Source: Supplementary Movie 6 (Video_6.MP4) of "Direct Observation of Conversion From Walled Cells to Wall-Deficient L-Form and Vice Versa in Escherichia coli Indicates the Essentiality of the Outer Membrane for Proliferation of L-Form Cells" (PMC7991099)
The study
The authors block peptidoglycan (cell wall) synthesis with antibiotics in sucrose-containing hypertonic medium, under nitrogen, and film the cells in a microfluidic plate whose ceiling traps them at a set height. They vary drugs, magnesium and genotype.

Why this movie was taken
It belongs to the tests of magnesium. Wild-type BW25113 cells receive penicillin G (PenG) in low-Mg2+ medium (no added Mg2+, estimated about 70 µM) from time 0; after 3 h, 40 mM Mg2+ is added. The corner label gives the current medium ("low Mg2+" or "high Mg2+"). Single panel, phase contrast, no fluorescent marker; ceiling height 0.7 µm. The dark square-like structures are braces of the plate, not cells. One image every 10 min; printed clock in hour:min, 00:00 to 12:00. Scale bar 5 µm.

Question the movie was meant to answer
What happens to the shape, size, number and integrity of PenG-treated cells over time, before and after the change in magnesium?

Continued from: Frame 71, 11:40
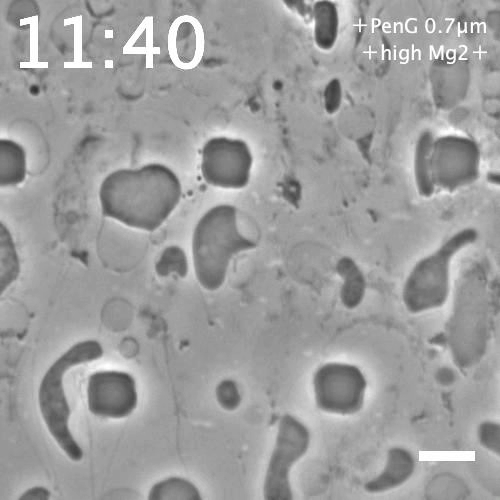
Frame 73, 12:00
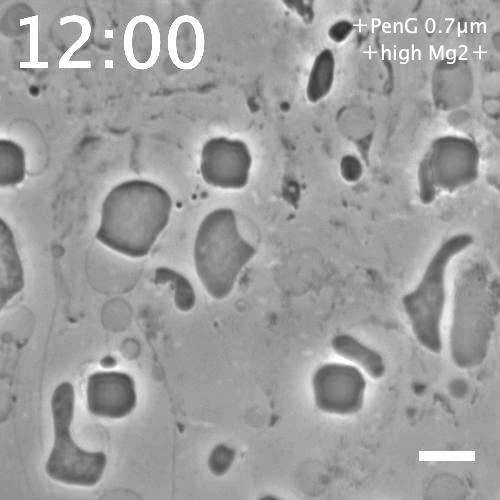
The surviving cells still reshape their membranes fast at the end of the movie, and not every stretch ends in division. The arched cell at the lower-left brace becomes a shorter L-shaped body by 12:00; a small dark piece remains where its upper tip lay, so the tip probably pinched off. The tadpole-shaped cell beside the pale inactive body at the right edge draws its bulb into an 11 µm spindle without parting. The heart-shaped cell loses its notch by 11:50 but keeps corners against its vesicle, and the wedge's horn fills out while its vesicle still dents one face; both fit cytoplasm spreading wherever lifted outer membrane leaves room.

Membrane failure probably continues: the smooth rod at the right-hand brace turns pale and ragged over its upper half by 12:00, within 10 min, though its lower end stays dense.

After nine hours in high Mg2+, then, some cells remain intact and remodelling, while others still fail. Drift prevents a reliable count, and this recording has no parallel control. In the paper's companion recording (Supplementary Movie 5), PenG-treated cells left in low Mg2+ were mostly debris by 05:00, while those in high Mg2+ still filled the field at 06:00, so added Mg2+ probably helps these cells survive.

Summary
PenG stops new peptidoglycan from being cross-linked, so cells that keep growing lose the wall that gave them their rod shape and come to rely on their membranes, with sucrose limiting water entry. Cells lengthened and widened as rods until bulges opened near midcell from 00:40. By 02:00 the bulged cells were angular and branched, and pale caps and vesicles, probably outer membrane lifted off the cytoplasm, surrounded many of them. From about 02:20 cells parted at thin membrane necks, probably without a septum, while others condensed, leaked or lysed. After Mg2+ was added at 3 h, some condensed cells reswelled by 03:20, but several collapsed again by 03:40. Survivors then stretched into tubes, up to 20 µm by 04:40 and about 25 µm later, which parted and relaxed into compact bodies. Some small pieces grew and others shrank. By 12:00 broad cells, small bodies and ghosts coexisted, and membrane failure had not stopped.

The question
The movie answers this partly. Shape is clear: 2–4 µm rods (00:00) become lobed and branched in low Mg2+ (02:40), then tubes, ovals and wedges in high Mg2+ (04:40, 07:10, 12:00). Size diverges: the heart-shaped cell is over 6 µm across at 12:00, while other bodies stay near 2 µm. Scission makes new bodies in both media. Their total projected area rises about fivefold by 04:20–05:10, then falls to about threefold by 12:00, and fewer intact cells are in view then than at 00:00, though drift prevents a true count. Integrity fails in both media. Condensed cells are about as common at 05:10 as at 02:40 and become rare only later, partly by lysing or paling, so this alone does not show stabilisation. The companion recording (Supplementary Movie 5) helps: cells kept in low Mg2+ were mostly debris by 05:00, while those in high Mg2+ still filled the field at 06:00. Lasting survival here therefore fits a protective effect of Mg2+, but fields, densities and medium exchange differ.

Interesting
1. Condensation is reversible in volume but seldom ended in recovery. The cell beside the central brace reswelled and was a ghost by 03:40; the right-edge one condensed again at 03:30 and 05:00, then faded by 08:30; a pale oval collapsed at 10:00 and a pale rod emptied by 11:10. At least one, at the upper left, kept ordinary density from 04:30. I am confident of the volume changes, not of their cause. Test: switch with and without Mg2+, using a voltage dye, propidium iodide and a cytoplasmic GFP.

2. Inner and outer membranes may separate at different times. Threads or pale sleeves joined parted bodies at 05:10, 07:10 and 09:50. Moderately sure; retraction fibres could look alike. Test: label both membranes and the periplasm, and bleach one daughter's periplasm to see whether signal returns from its partner.

3. Bending around braces, vesicles or stationary cells often preceded scission (06:20, 08:10, 11:10), so confinement may promote division. Weakly sure, because cells also split in the open and flow could pull them. Test: compare scission rates with different obstacle spacing and flow, and tag DNA to see which pieces inherit chromosomes and grow.

